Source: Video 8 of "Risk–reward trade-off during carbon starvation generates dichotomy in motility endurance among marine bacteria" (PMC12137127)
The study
The authors grow marine bacteria in carbon-rich marine broth, wash them into a medium without carbon, and use video microscopy and cell tracking to measure swimming over 2 days of starvation in 26 strains.

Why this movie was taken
It is an example movie for one strain, Vibrio lentus 5F79, sampled 4 h after the start of carbon starvation. Single panel: phase-contrast microscopy, ×20 air objective, focused midway up a 1 mm deep chamber; no fluorescent marker. The numbers drawn on the image appear to be track labels from the tracking software, and the small coloured marks appear to be the tracks; the paper does not explain either. It is also not stated whether the image shown is background-subtracted. Field of view about 0.65 mm × 0.65 mm, recorded at 25 frames per second and shown in real time; recordings were typically 30 s. No clock or scale bar is printed. About half of the file's frames are duplicates. Any drift of the whole field was left in the video and subtracted only in the analysis; cells averaging under 12 µm/s were counted as non-motile.

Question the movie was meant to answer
How do the cells of this strain move, if at all, after 4 h without carbon?

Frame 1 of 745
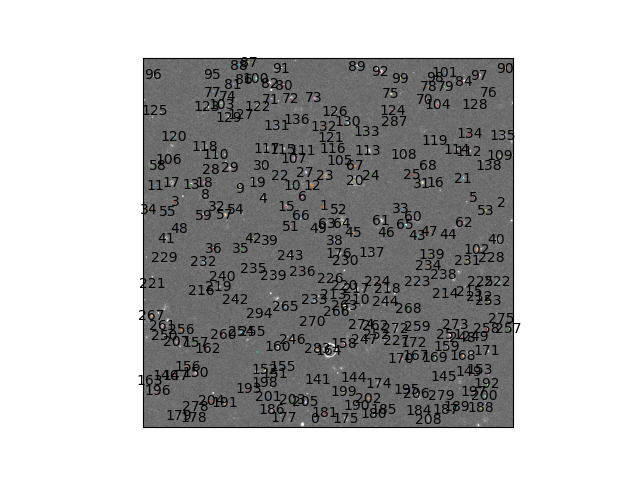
The system is a suspension of *Vibrio lentus*, a marine bacterium, 4 h after its external carbon was removed. Marine vibrios typically swim with a polar flagellum turned by a sodium-driven motor. Respiration pumps out Na⁺, and its return through the motor generates torque; in *V. alginolyticus*, reversing the motor backs the cell up, and a flick of the flagellum then reorients it [PMC4640873]. Swimming can carry a cell to new nutrients, but without food both propulsion and flagellar upkeep must draw on internal reserves. The experiment asks whether these cells still pay that cost or have stopped.

Most cells now appear as small specks scattered singly, with roughly two hundred track labels; a few small groups of specks and one large ring near 164, probably an out-of-focus particle, are the exceptions, so starvation has not visibly gathered the population into large aggregates. Because the focus is midway up the chamber, the cells are suspended away from its floor and ceiling; a still cell here would jiggle by Brownian motion, sink slowly or drift with the fluid. The flagella are not resolved, and a single frame cannot separate swimmers from passive cells. The test is whether individuals follow independent, sustained paths, rather than jittering in place or all shifting together.

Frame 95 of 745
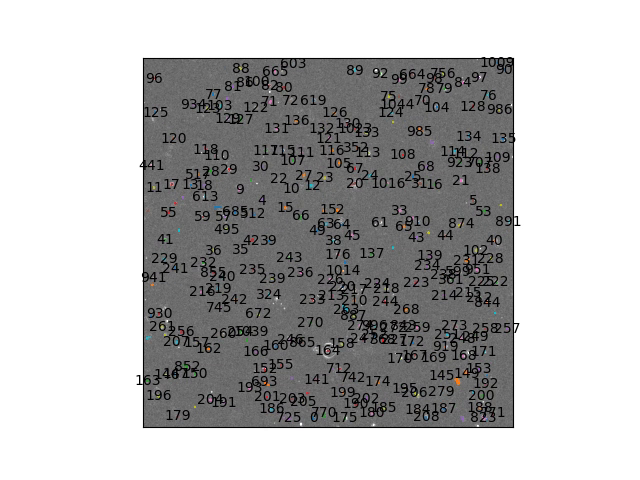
Most labelled *V. lentus* cells stay almost where they were over these roughly 3.8 s, so they are not swimming. Cells that can be followed move about 3 µm, near 1 µm/s and far below the study's 12 µm/s cutoff, and neighbours move alike: those toward the upper edge shift about 4 µm downward, while those near the lower edge shift slightly upward and to the left. Separately driven flagella would send neighbours along different paths, so slow fluid flow plus Brownian jitter is the better reading.

Track numbers climb from the 200s past 1,000, but this is not a stream of arriving swimmers. One spot was numbered 389, then 600, then 1016, probably the same slow cell lost and reacquired as it bobbed through focus.

Brief, unlabelled marks keep appearing in new places, but they come and go where they are, without the growing line a swimmer would leave. Swimmers outside the focal layer or hidden behind labels cannot be excluded. The still cells may have stopped their motors, lost their flagella or died, which these frames cannot distinguish; *V. cholerae* and *V. fischeri*, for example, can eject their polar flagella when nutrients run out [PMC6424402].

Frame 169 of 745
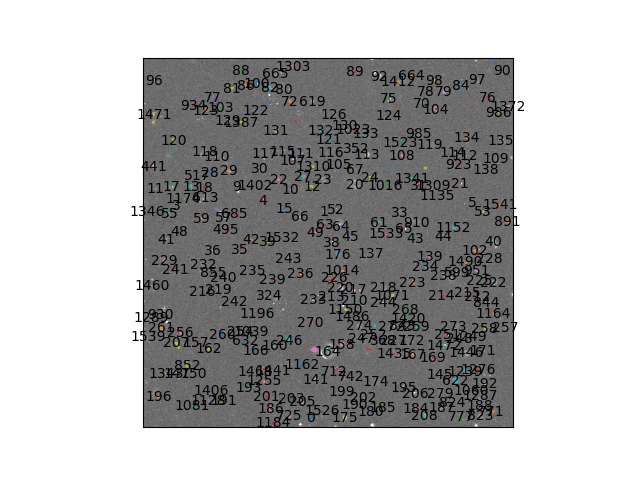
The labelled *V. lentus* cells remain passive for another 3 s or so, and their small displacement is again shared flow. Toward the upper edge neighbouring cells shift about 3 µm the same way, about 1 µm/s; lower down they hardly move. Separately driven flagella would send neighbours along different paths, whereas moving fluid carries them together.

Track numbers rise by roughly 500, yet most labels persist, so most new tracks must be brief. Some are again renumbered slow cells: 603 gives way to 1303 at nearly the same spot. A conspicuous mark beside the ring near 164 stays in place for at least a second; when uncovered, the object beneath is a smaller pale ring, an out-of-focus body and not a swimmer's path.

None of the brief marks travels as a swimmer would, so the renewal of tracks reflects cells and faint objects flickering across the detection limit. These frames show a non-swimming population in the focal layer, though swimmers above or below it would not be seen.

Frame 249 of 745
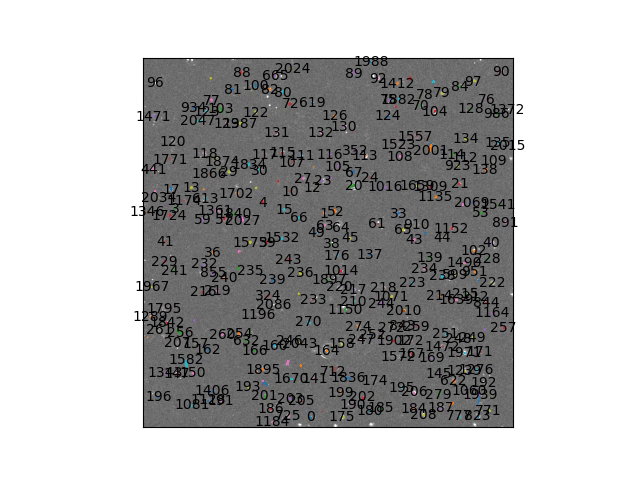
The labelled *V. lentus* cells still show no swimming over these 3.2 s, and their residual motion again looks like passive transport. Many cells in the upper half of the field shift together by about 2–3 µm, under 1 µm/s, while many in the lower half barely move. That unevenness suggests slow fluid flow more than rigid drift of the whole chamber. Bacteria this small cannot coast, so a cell staying put has no effective thrust now. Repeated forward-and-reverse runs would also give little net travel, but the persistent labels make no such excursions.

Some new tracks belong to stationary objects: the conspicuous mark later numbered 2001 sits on a pale, diffuse patch about 14 µm across, far larger than a focused vibrio and probably an out-of-focus particle or clump, and cell 1460 is renumbered 1967 where it sits. Several early labels, such as 28, 35 and 48, vanish, probably as cells leave focus or detection fails. The brief marks stay where they appear too, so none of them reveals a swimmer crossing the focal layer.

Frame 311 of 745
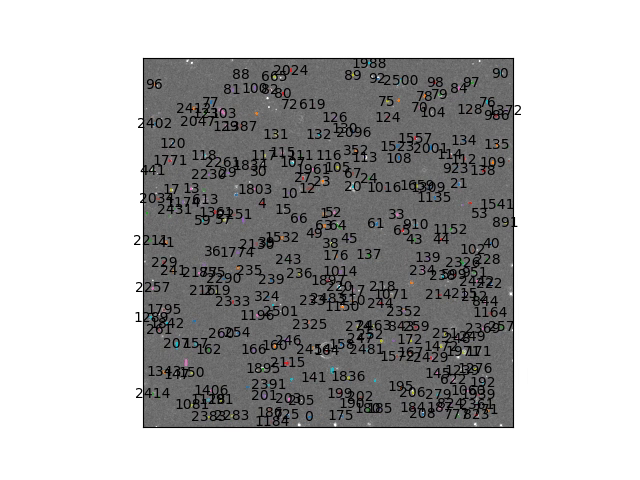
The labelled *V. lentus* cells still show no sustained swimming over these 2.5 s. Most shift only about 1–4 µm, often alongside their neighbours, as expected of cells without net thrust carried by slow flow. Cell 12 seems to go farther, but its label steps back and forth between two neighbouring spots while its mark spans both, so the tracker is probably swapping between two close objects and no cell has run.

The turnover of numbers again comes partly from resident cells: the slow cell once numbered 1460 and then 1967 is now 2257, while 98 returns after a gap in its label. Some lost labels therefore reflect missed detection, perhaps as a cell bobs through focus, not departure. Elongated marks beside 150 and 57 also stay in place, the first throughout and the second for about a second, so they are not swimmers' paths. The one beside 150 lies on a faint, diffuse streak well over 10 µm long, too large and blurred to read as a single focused vibrio.

About 430 new numbers appear, but none of the new marks travels as a swimmer would.

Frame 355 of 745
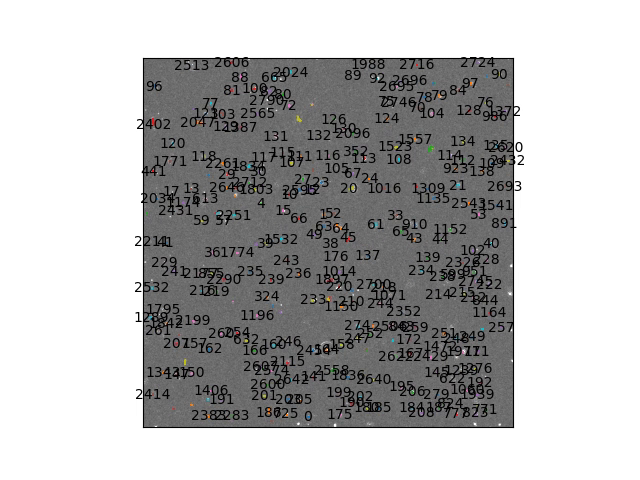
The labelled *V. lentus* cells remain passive for these 1.8 s. Most move by 0–4 µm, and several neighbours toward the upper edge shift the same way while others barely move, consistent with slow, uneven flow carrying cells that make no effective thrust.

Cell 12 ends about 9 µm from where it began, but by jumping between two nearby positions and back. A vibrio could cover that distance in a fast forward-and-reverse run. However, label 2595 appears beside it when it first jumps, so the tracker more likely switched between two close objects. Its displacement is therefore poor evidence of slow swimming.

Resident cells still feed the track count: the cell numbered 1460, 1967 and then 2257 is now 2532. One newly conspicuous mark, 2586, stays put for over half a second before losing its label. About 290 new numbers appeared, and none of their marks moves away from where it formed, so they give no sign of swimmers.

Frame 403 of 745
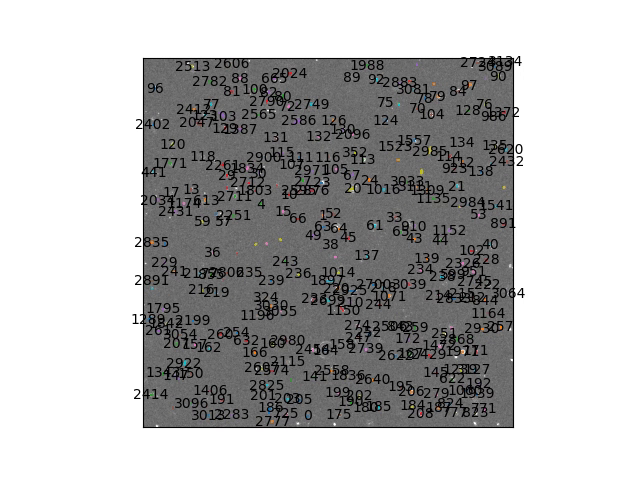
The labelled *V. lentus* cells remain non-swimming over these 1.9 s. Most move no more than about 4 µm, with little sign of thrust strong enough to separate them from passive neighbours.

Cell 12 loses its number, but 2595 and the new 2876 then sit side by side where it had been jumping. This strengthens the reading of two close objects exchanged by the tracker, not one cell running forward and back. Object 2586 regains its label at the same spot, so its earlier loss was a missed detection, not departure.

Two elongated marks also stay put, one numbered 2675 and later 2985, the other 2818. Between detections the first is bare: a pale, round, diffuse patch about 14 µm across, so its elongation comes from the tracker wandering over an out-of-focus particle or clump, not from a long or dividing cell. Likewise, marks remain where 1532 and 176 have lost their labels.

About 340 new numbers therefore do not count arriving swimmers, and none of their marks follows a swimming path.

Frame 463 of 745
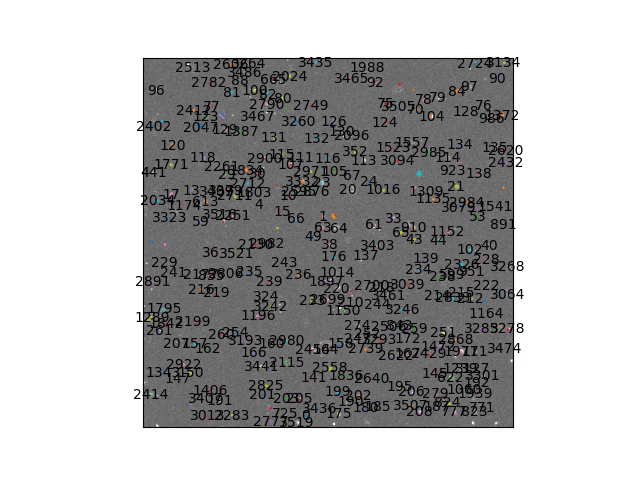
The labelled *V. lentus* cells still show no effective propulsion over these 2.4 s. Neighbours toward the upper edge, including 96, 88, 1988, 92 and 90, shift about 1–4 µm the same way, while many in the lower half barely move. A bulk flow of about 1 µm/s explains this shared displacement better than separately driven flagella.

Several changes in track identity come from resident objects. The one called 2586 is now 3260 at the same spot, with a gap in its label between appearances. Number 176 returns where its mark had persisted, confirming a missed detection. The mark labelled 3142 for most of the interval is unlabelled at both ends yet hardly moves, and those beside 1 and the lost 103 also stay near their earlier positions.

About 390 new numbers therefore do not count new swimmers. None of the new marks runs across the focal layer; each flickers on and off where it lies, as expected of passive cells hovering at the edge of detection.

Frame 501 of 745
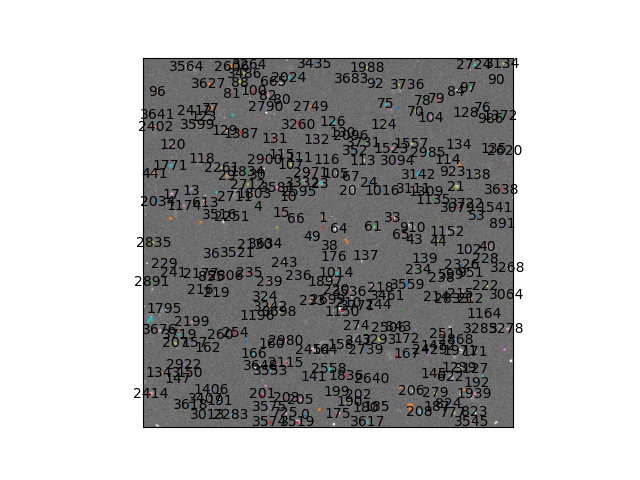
The labelled *V. lentus* cells are still not propelling themselves over these 1.5 s: most shift by under 4 µm, and many neighbours toward the upper edge move the same way by 1–3 µm while lower cells hardly move, as passive cells in a slow, uneven flow would.

Several newcomers are clearly residents. Numbers 2782, 3465, 3039 and 3441 give way to 3627, 3683, 3559 and 3646 almost exactly where each sat, and 3676 appears where 261 was lost. Number 3142 also drops out and returns in place, so gaps in detection, not swimming, explain these changes.

About 250 new numbers appear. Because one resident can use several, this count says nothing about cells starting or stopping. The sounder evidence is that no mark, old or new, leaves its neighbours behind. An absence of change over seconds is expected if starvation responses unfold over hours and this recording is only a snapshot.

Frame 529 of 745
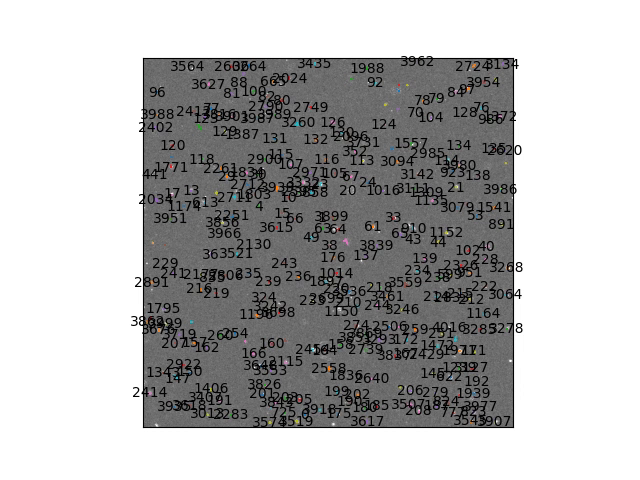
The labelled *V. lentus* cells still show no effective propulsion over these 1.1 s. Most shift by less than about 3 µm, and several neighbours toward the upper edge move the same way, as passive cells in slow flow would.

Renumbering of residents continues: 3641 and 3638 give way to 3988 and 3986 almost exactly where they sat. Object 3260 briefly loses its label while its mark remains, and an irregular mark beside 38 stays after losing label 3729, so neither change is a departure.

One elongated mark near 1795 disappears for about 0.2 s and uncovers what it lay on: a small loose group of specks, perhaps a few cells held together or debris. The group stays where it is and is marked again as 3862, so no swimmer left the focal layer. A group of several detections close together would also let one stationary object generate many short tracks, which may help explain the 280 or so numbers added here.

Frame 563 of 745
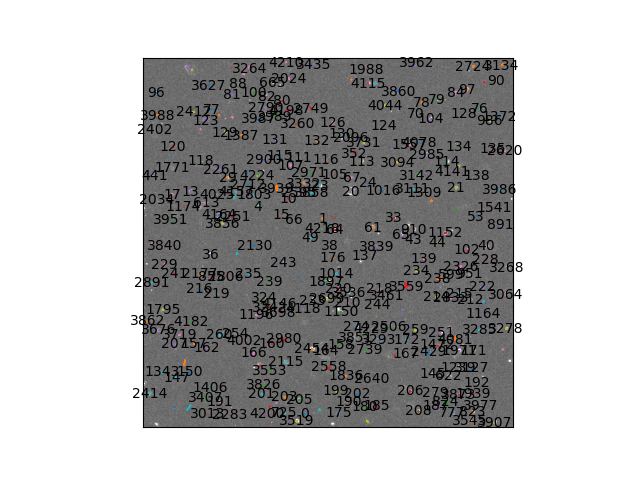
The labelled *V. lentus* cells still show no effective propulsion over these 1.4 s. Most shift by less than about 4 µm, far less than the 16 µm or so that steady swimming at even the study's 12 µm/s cutoff would give, so passive flow and Brownian motion suffice.

Several changes in identity again come from residents: the long-followed 63 becomes 4218 in place, and 3564 becomes 4149 before losing its label while a mark remains. An elongated mark resembles a short run, but it sits where 2922 was numbered and stays there for nearly half a second, so it is not a cell travelling along that line. The irregular mark beside 38 also stays put until disappearing at the end, more likely lost detection than a cell swimming away.

Numbers rise by about 210, fed by such residents. No mark extends into the lengthening, curving line that a swimming vibrio would draw, so this interval gives no evidence of swimmers crossing the focal layer.

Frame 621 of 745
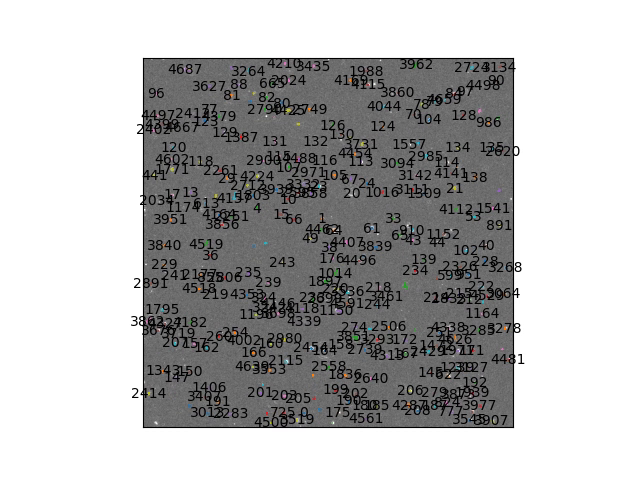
The labelled *V. lentus* cells still show no effective propulsion over these 2.3 s. Most shift by no more than about 5 µm, whereas steady swimming at the 12 µm/s cutoff would carry a cell about 28 µm. Toward the upper edge, 3264, 80, 1387 and 2024 again drift the same way at roughly 1 µm/s while many lower cells barely move, so uneven bulk flow still explains the shared part of the motion.

Single residents continue to generate several identities. The irregular object numbered 3564 and then 4149 becomes 4385 and then 4687 without leaving its spot; it is a pale, diffuse patch with a bright speck on it, probably an out-of-focus particle or clump. The cell called 63 and then 4218 is now 4462, 3988 gives way to 4497, and the long-followed 352 becomes 4454. Number 3559 loses its label, but its mark stays over a similar pale patch, so that loss is not a departure.

About 460 numbers are added, but these examples show why that total cannot measure motility. No mark, however brief, makes a swimming run.

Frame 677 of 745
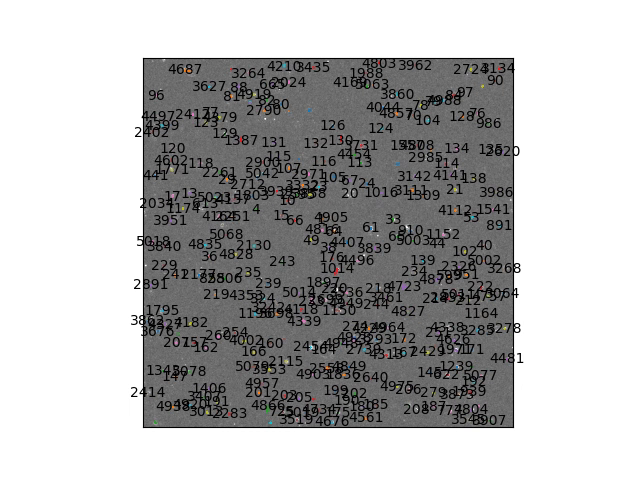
The labelled *V. lentus* cells still make no effective headway over these 2.2 s. Toward the upper edge 3264, 88, 2024, 1387 and 1988 drift the same way, as most cells there do, by about 1–4 µm (roughly 1 µm/s), while 243, 166 and 199 lower down barely move, so slow flow still accounts for most of this displacement. The flow is no faster than before.

Many cells carry numbers below about 200, dating from the start of the recording, so they have stayed near focus for about 27 s. That is plausible for passive bacteria, which probably sink and diffuse only several micrometres in that time, whereas steady swimmers would usually leave the thin focal layer.

Residents keep changing identity: 43, 228 and 150 become 5003, 5002 and 5078 in place, and the cell once numbered 63 is now 4816. An irregular mark gains label 4723 but was already there, so it is not an arriving swimmer. None of the brief tracks moves like a swimmer either.

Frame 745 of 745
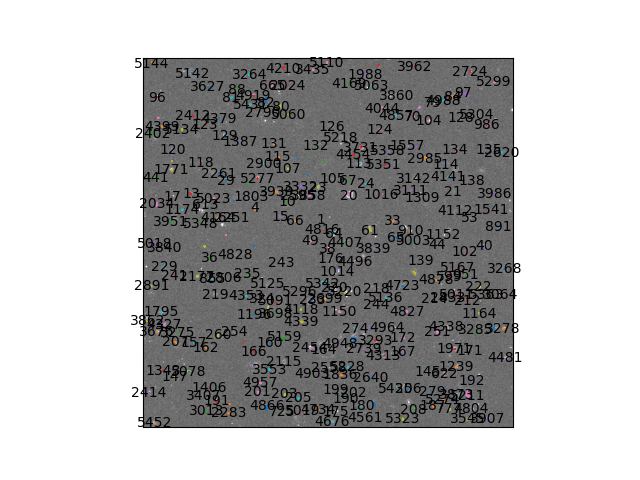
The labelled *V. lentus* cells end the recording still making no effective headway. Over these 2.7 s most shift by about 0–5 µm, whereas steady swimming at the 12 µm/s cutoff would give over 30 µm. Toward the upper edge 2024, 88, 96 and 1988 again drift the same way at about 1 µm/s, while 166 and 199 lower down stay put, as passive cells in uneven flow would.

Cells 1, 4, 10, 13, 15, 17 and 20 keep their numbers after nearly 30 s, so their lack of propulsion is sustained, not a brief pause. Newer numbers again go to residents: 2326, 1897 and 5014 become 5167, 5342 and 5296 in place, and 5023 disappears and returns.

The movie therefore shows a non-swimming population in the focal layer 4 h into starvation: no long-lived or brief track makes a run, although a rare swimmer hidden behind labels or passing outside focus could be missed. It cannot show whether starvation stopped these cells, which needs an earlier time point from the same culture.

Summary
*Vibrio lentus* probably swims, as marine vibrios typically do, by turning a polar flagellum with a sodium-driven motor. During starvation, that work must be paid for from internal reserves. This recording samples cells 4 h after carbon removal. From 0 to about 30 s, the cells stay mostly singly suspended and make no effective headway. Over a third of the numbers visible at the start are still present at the end, including 1, 4, 10, 15 and 20. About 200 objects that can be followed for at least 10 s have a median net speed near 0.8 µm/s, and none exceeds 2 µm/s.

The cells are carried slowly and together. Upper cells such as 96 and 88 travel about 40 µm downward (roughly 1.3 µm/s), right-hand cells such as 40 and 192 drift left, lower cells such as 175 and 208 drift up and left, and 162 hardly moves. Displacement varies smoothly with position and keeps the same pattern throughout; once this is subtracted, only about 0.2 µm/s of individual motion remains, as expected of passive cells. Track numbers pass 5,400, but many go to resident cells after missed detections, so they do not count swimmers.

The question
The movie answers it for the cells in focus: they do not swim, and only drift and jitter. At the study's 12 µm/s cutoff, a straight swimmer would cover about 360 µm in the recording; these cells cover tens of micrometres or less, largely with their neighbours. Brief tracks do not hide an obvious swimming fraction either. The longest mark in the movie spans about 25 µm and stays where it is, and no brief mark makes a confirmed run. Searched in the same way, the study's movie of *V. kanaloae* at 4 h reveals its two swimmers, with trails up to about 110 µm, and that of *V. coralliilyticus* at 8 h shows many. A rare swimmer could still be missed behind the labels or outside the focal layer. Frames 1 and 745 show the result best; frames 249, 463 and 563 show that it is sustained.

Starvation cannot be named as the cause from this movie, because no fed sample of this strain is shown. The study does list 5F79 among strains without motility at 22–28 h, so the lack of swimming seen here is not followed by recovery in that later sample.

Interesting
1. Suspended cells converge slowly toward a point near the lower part of the left edge. In incompressible fluid, this would require outflow above or below focus, perhaps from convection or evaporation. Such flow could carry non-swimmers to new surroundings. I am fairly sure of the pattern but unsure of its cause. Inert beads imaged at several depths in a sealed chamber would test it.

2. Several elongated or irregular marks that look like long cells or short runs lie on stationary pale patches or loose groups of specks, such as 2985 at about 16 s (a patch about 14 µm across) and 3862 at about 20 s. They are probably out-of-focus particles or small clumps. Whether any are starved cells sticking together is a guess; imaging at several depths with a DNA stain would tell.

3. What stopped the cells is open: the motor may have lost its sodium gradient, been switched off or been discarded, or the cells may be dead. Discarding has precedent, since *V. cholerae* and *V. fischeri* eject polar flagella when nutrients run out [PMC6424402]. The saving could matter: building and turning flagella is estimated at about a tenth of the energy budget of a growing *E. coli* [PMC9323006]. Flagellar, viability and membrane-potential stains, followed by refeeding, could separate these cases: an intact motor should restart within minutes, whereas a lost flagellum must be rebuilt.

